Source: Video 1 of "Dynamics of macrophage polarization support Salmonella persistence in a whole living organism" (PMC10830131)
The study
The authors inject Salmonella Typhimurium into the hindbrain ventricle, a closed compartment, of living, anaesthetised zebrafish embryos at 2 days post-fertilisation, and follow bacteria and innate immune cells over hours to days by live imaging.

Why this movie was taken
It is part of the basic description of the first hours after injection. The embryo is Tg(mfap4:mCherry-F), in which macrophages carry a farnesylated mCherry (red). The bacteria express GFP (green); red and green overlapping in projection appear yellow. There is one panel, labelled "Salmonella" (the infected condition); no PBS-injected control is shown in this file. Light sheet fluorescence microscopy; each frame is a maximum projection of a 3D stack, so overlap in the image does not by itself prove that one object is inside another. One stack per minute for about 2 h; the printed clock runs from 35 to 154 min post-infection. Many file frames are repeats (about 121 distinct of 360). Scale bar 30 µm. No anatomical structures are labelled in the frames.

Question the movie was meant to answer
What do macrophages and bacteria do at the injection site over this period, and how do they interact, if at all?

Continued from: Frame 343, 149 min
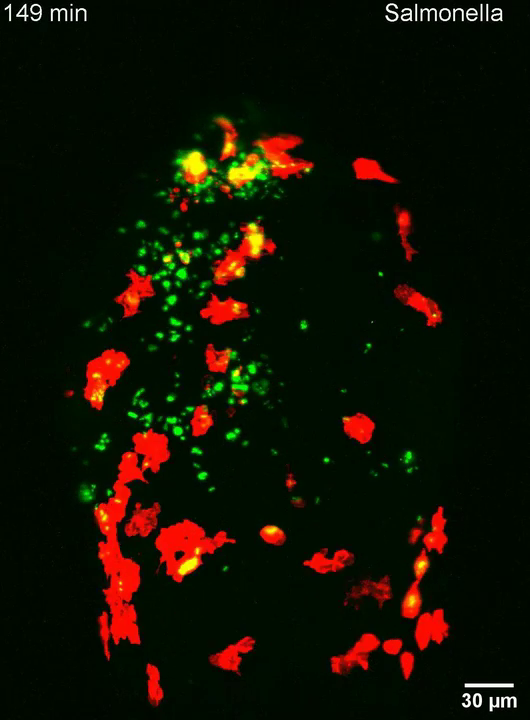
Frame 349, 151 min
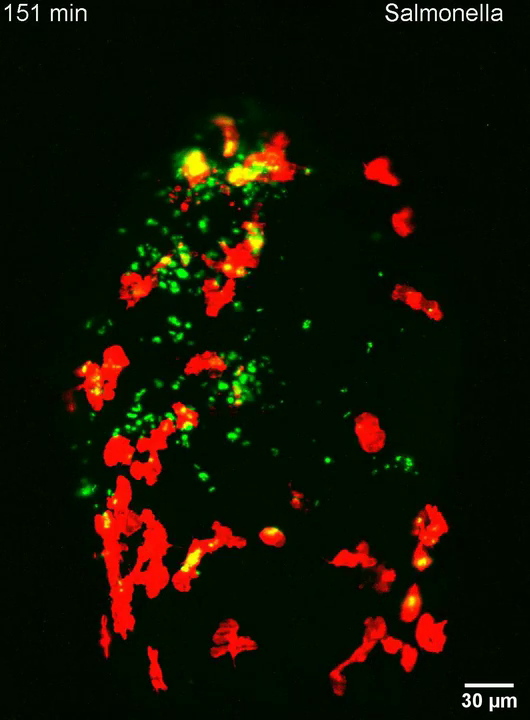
Macrophages on the bacteria-rich flank now turn their advance into contact inside the Salmonella field. The leading cells break from the flank file by 150 min, and by 151 one stretches to the small GFP-containing macrophage, bridging flank and field. The recruits themselves gain almost no GFP, so this is arrival rather than shown uptake.

Behind them, the aggregate briefly fuses in outline with the flank cells, then sorts itself. The macrophage with the brightest GFP pulls out as an elongated cell reaching toward the midline, its cargo intact, while its GFP-free partners stay by the flank. Parting without visible loss of cargo fits loose adhesion. A single bacterium now lies against its side, possibly the one that escaped earlier.

Within the field, the cell that had left the chain rejoins it, and a margin macrophage extends an arm into the bacteria with GFP at its tip, perhaps starting engulfment. Anteriorly, the two margin cells compact onto the large clump, but free bacteria persist around it, and a bright isolated bacterium that one of them had crossed lies free behind it.

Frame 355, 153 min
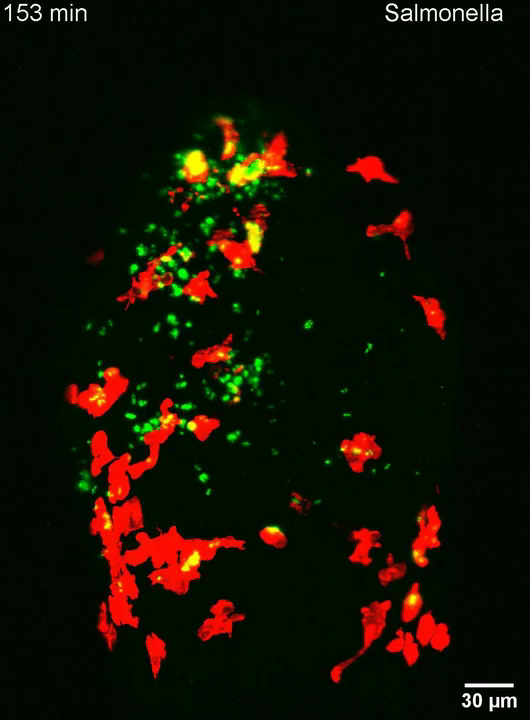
Macrophages bring more of their surface over bacteria, but the new overlaps are too brief to count as capture. On the bacteria-poor flank, a loose Salmonella cluster shifts toward a GFP-free macrophage by 152 min, and by 153 the cell has moved onto it, with several GFP spots in its outline as most of the free cluster disappears. A single minute of overlap in projection could be engulfment or a cell lying across the bacteria.

On the bacteria-rich flank, the bridge breaks. The leading recruit stretches into the field and gains GFP spots, by feeding or perhaps from the small macrophage, which moves off with a round GFP body at its edge. The margin macrophage spreads among the bacteria with a ring-like overlap, resembling a phagocytic cup.

The macrophage with the brightest GFP reaches the rounded cell at 152 min, then draws back, leaving it intact. Its GFP-free partners rejoin it, so their separation was only brief. Many free bacteria persist.

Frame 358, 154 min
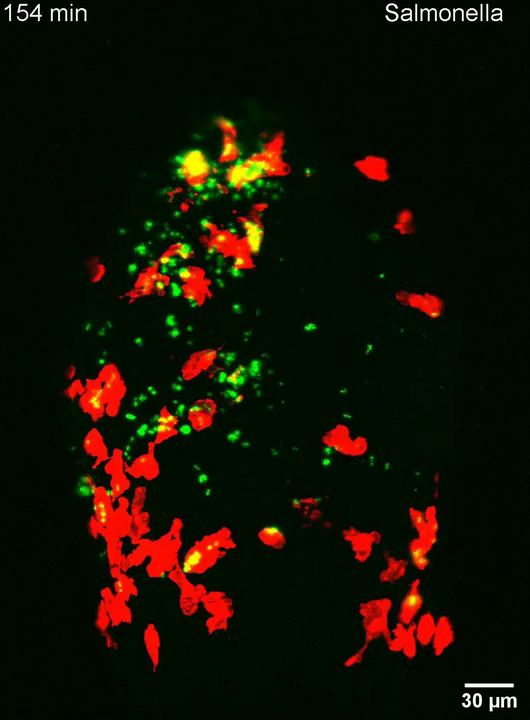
Macrophages keep separating from prey and from each other, so several contacts fall short of stable capture. On the bacteria-poor flank, the macrophage bends into a crescent and loses nearly all GFP overlap, while Salmonella lie free beside it, so it had only lain over or touched them. Elsewhere overlap is more lasting: about half of all GFP signal now lies over macrophages, against roughly a fifth at 35 min, while the total has not fallen.

On the bacteria-rich flank, the elongated recruit resolves into a GFP-spotted front body and a nearly GFP-free rear one with a thin neck, probably two touching cells parting. The small macrophage leaves behind the round GFP body at its edge, which was evidently not internalised, and now shows a ring with overlapping GFP, perhaps another phagocytic attempt. The macrophage with the brightest GFP pulls free with its cargo, as its partners link to a rear midline cell.

The rounded cell remains intact. As the movie ends, macrophages are far more numerous than at 35 min, yet many Salmonella persist: bacteria have moved onto or into macrophages more than they have been removed.

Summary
Macrophages form a mobile innate defence around the hindbrain ventricle: they crawl in, probe with lobes and thin processes, and apparently engulf Salmonella on contact. At 35 min about a dozen mfap4-positive cells were present, and four already overlapped strongly with GFP among the dense bacteria. Until about 65 min these cells stayed local while sparse flank bacteria thinned, partly because a clump travelled away. From 65 to 110 min more macrophages appeared along both flanks and at the rear, and some crawled tens of micrometres. From 110 min largely GFP-free recruits entered the cavity. Meanwhile laden cells failed: one ballooned from 92 min and scattered by 110, a second broke up at 118–120, and the uppermost shed blebs from about 110. A third type of change was slower: a GFP-containing rear cell shrank into a smooth, immobile sphere by 122 min. From 129 to 154 min macrophages repeatedly touched, clustered and parted, and several apparent captures reversed. Macrophage area rose about 6.5-fold; separate bodies nearly tripled, but touching cells hide more.

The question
The movie answers partly. Macrophages clearly accumulate, mostly along the flanks first, then within the bacterial field. GFP shifts toward them: the share lying over macrophages rises from about 22% to 54% while total GFP does not fall, and overlap exceeds what chance superposition gives. The anterior clump becomes largely macrophage-overlapping between 129 and 146 min. Uptake is therefore likely, and the study's 3D reconstruction at 3 h shows one macrophage enclosing bacteria, but these projections cannot prove internalisation and overlap was sometimes lost within a minute (153–154 min). Free GFP area falls by nearly half without disappearing, so redistribution is clearer than killing. This file has no PBS control; in the study's other movies, PBS-injected embryos show several-fold less macrophage signal from 1 h and almost no neutrophils in the hindbrain at 2 h, so injection injury alone probably does not explain the recruitment.

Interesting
1. Of four macrophages laden at 35 min, two broke up, leaving scattered GFP and membrane ghosts, and one shed blebs while keeping its GFP. Early heavy loading may be costly, freeing bacteria or feeding later recruits. Moderately sure of two deaths, unsure of mechanism; necroptosis is reported for zebrafish macrophages with Salmonella [PMC12830592], whereas ballooning is also seen in pyroptosis [PMC11433784]. Test with a death dye, unprojected stacks, and pathway-specific host mutants.

2. Most late recruits stayed nearly GFP-free, and many clustered at the bacteria-rich flank (141–154 min). They may respond to signals from other macrophages or injured tissue, or need time before feeding. Sure of the pattern, unsure of the cause. Test by tracking cells in 3D after injecting PBS, beads or killed bacteria, and by blocking chemokine receptors.

3. Some rounded GFP clumps travelled without mfap4 signal, one about 70 µm in 10 min from 53 min, past bacteria that stayed still; free GFP points also became fewer but larger (35–110 min). Unlabelled neutrophils may carry bacteria, as infected siblings have many by 2 h. Loosened clumps, aggregation, growth or focus are alternatives. Low to moderate confidence. Test with a neutrophil reporter and colony counts.

